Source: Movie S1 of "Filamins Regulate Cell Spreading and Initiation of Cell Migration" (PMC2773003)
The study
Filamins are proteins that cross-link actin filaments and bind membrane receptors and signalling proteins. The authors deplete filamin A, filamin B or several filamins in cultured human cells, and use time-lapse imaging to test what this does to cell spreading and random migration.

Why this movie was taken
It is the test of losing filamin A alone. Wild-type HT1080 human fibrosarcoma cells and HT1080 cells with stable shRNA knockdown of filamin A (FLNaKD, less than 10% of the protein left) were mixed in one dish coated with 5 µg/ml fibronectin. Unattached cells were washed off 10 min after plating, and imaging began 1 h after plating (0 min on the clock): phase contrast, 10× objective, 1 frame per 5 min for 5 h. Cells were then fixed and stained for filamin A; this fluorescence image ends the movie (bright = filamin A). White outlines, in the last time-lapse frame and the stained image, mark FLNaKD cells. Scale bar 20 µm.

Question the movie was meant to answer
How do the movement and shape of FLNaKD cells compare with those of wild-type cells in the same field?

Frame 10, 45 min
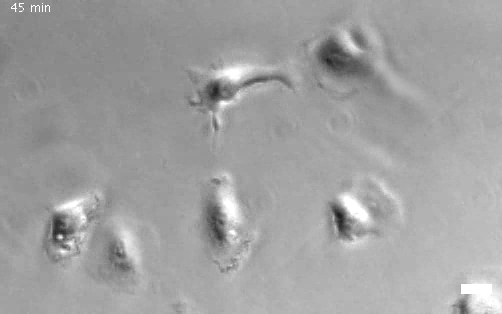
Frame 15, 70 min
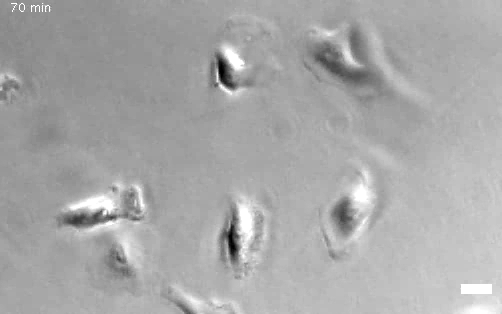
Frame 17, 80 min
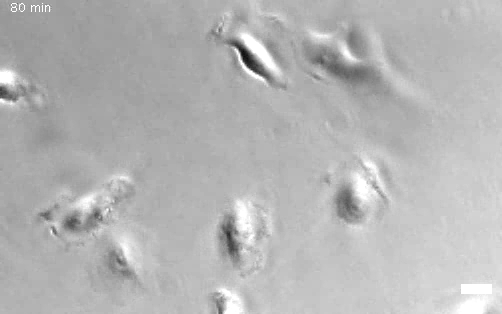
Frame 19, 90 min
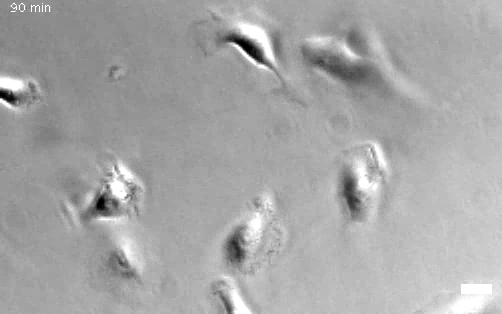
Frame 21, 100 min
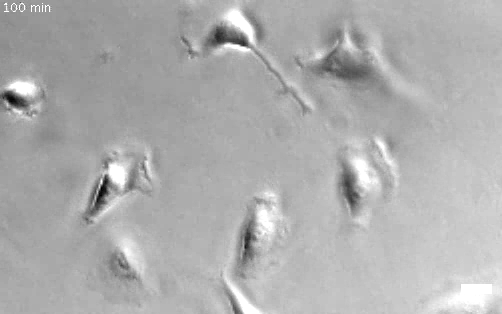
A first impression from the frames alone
Knockdown cell alternates its protrusion between the same two sites roughly every 30-45 min while its body stays almost in place. Seen: protrusion favours the upper right near 45 min, upper left near 60, upper right at 80-100, upper left near 115, right at 125-135, upper left again at 140-145, right at 150-170, a small upper-left projection at 180, and right at 195. The two sites sometimes overlap in time. The notes describe each swing separately as an unstable front, but together they look like repeated switching between two preferred sites. Inference: two long-lived adhesion or cortical sites could compete for a limited pool of Rac or actin activators, or protrusion at one site could build tension that ends it and frees the other. Such a cell would be an active oscillator that cancels its own travel, not an inactive cell. With about four or five swings in one cell, a random sequence is not excluded.

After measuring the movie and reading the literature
Shifting fronts, but no proven two-site clock
One filamin-A-depleted cell pushes out on its right and upper left at overlapping times, but it also pushes elsewhere, shows no detectable rhythm, and first crawls about 40 micrometres; shifting fronts are also visible in the three cells of other genotypes viewed closely.

The question is whether a filamin-A-depleted cell swings its front between two fixed places while going nowhere. It concerns one cell and three upper-left events.

The tests that the claim needs mostly fail. The order of upper-left and right peaks is no more interleaved than in phase-randomised surrogates (p = 0.27-0.98). There is no autocorrelation return (p = 0.27-0.50). A memoryless-interval test is impossible with two upper-left intervals, 60 and 25 min.

The protrusions themselves are real. The right edge peaks near frames 10, 20, 27 and 33, the upper-left edge at 13, 25 and 30, with swings of 10-18 um, well above the frame offsets of about 2 um.

Three parts of the description fail. The body travelled 26 um by frame 10 and 42 um by frame 20, and only then stalled, within 9 um to frame 40; it passes the paper's 25 um motility criterion. There are not just two sites: over frames 10-14 edge growth swept from 130 to 230 degrees into a lower-left lamella, and right opposes lower left (r = -0.83 to -0.88) far more than upper left (-0.11 to 0.03, frames 10-33). Finally, the right lamella is still out in 2 of 3 upper-left events.

Some results go the other way. The first upper-left event excludes the right lamella. In the stalled phase, frames 18-33, the two are anticorrelated (r = -0.37 to -0.48, p = 0.04-0.09 by threshold), and the main shape component has matching lobes. One autocorrelation trough reaches p = 0.04 in one of two windows. A regular simulated seesaw would usually be detected, a ragged one often not. Mild, irregular competition therefore remains possible.

Shifting fronts were seen in 3 of 3 cells viewed closely in other movies: filamin-B knockdown, wild type (modest) and filamin-degraded. This is visual; automatic contours were too contaminated for rates.

The best explanation, inferred, is ordinary lamellipodium turnover in a stalling cell. Rac competition, adhesion sites, tension and genotype are all untested. The paper mentions active membranes with small nuclear oscillations and reports no significant FLNaKD migration phenotype; Figs 1, 2 and 5 do not plot protrusion angle. The nearest opened paper, PMC5436877, already describes competing out-of-phase lamellipodia and the proposed mechanism, and PMC3914813 describes transient lamellipodia in all directions. Only a filamin dependence would be new, and one cell cannot show it.

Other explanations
(a) Two-site antagonism with irregular timing: about 12%. For: stalled-phase r = -0.37 to -0.48. Against: R stays out in 2 of 3 UL events, interleaving at chance, no return peak, a third site; three events only, 5-min frames, no reporter. (b) Travelling lateral protrusion wave as the whole account: about 10%. Fits frames 10-14 (1 event); later UL lamellae grow with R still out. (c) Body rotation, focus or stage jitter as main cause: under 3%; lamellae appear and vanish and shifts are small against swings, though focus was not measured separately. (d) Filamin A loss as cause: not testable here, one cell; the paper finds no significant speed, directionality or circularity change in FLNaKD. (e) Contact with neighbours: possible after about frame 36; cannot explain earlier swings. Percentages of (a)-(c) and the main reading are exclusive; (d) and (e) are cross-cutting.

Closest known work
Nearest: PMC5436877 (opened, keyword passages). Citing Park et al. 2017, melanoma cells on fibronectin post arrays are persistent, random or oscillatory, with two competing lamellipodia out of phase, modelled by limited GTPase pools and ECM feedback. Same: competing lamellipodia and the very mechanism proposed here. Differs: opposite ends along topography, PI3K reporter; our cell shows no demonstrated oscillation and looks most like their 'random' class. PMC3914813 (opened, passages): transient lamellipodia appear and retract in all directions, with lateral waves; cites frequent lateral lamellipodia in fibroblasts. PMC10014943 (opened, passages): CHO-K1 active/inactive migration and protrusion oscillations from Rac-Rho-paxillin models; no filamin. PMC3305346 (abstract opening only): alternating-side shape waves in Dictyostelium. Left as new: only a possible filamin dependence, which is untested here; no such report turned up in eight searches.

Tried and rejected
Temporal-median background subtraction left a ghost of the stalled cell; replaced by local-contrast segmentation with static marks removed. First comparison script failed on the scale bar, fixed in a check (S2 bar set by eye). Front-jump rates (target 3.2/h for frames 10-36 and 4.7/h for 18-36; others 0 to 6.3/h) rejected as evidence because contours of S1 WT mid, S3 right and S4 right low include neighbours or debris. My impression that strict interleaving of peaks was informative was dropped after surrogates. Autocorrelation checked with a synthetic oscillator.

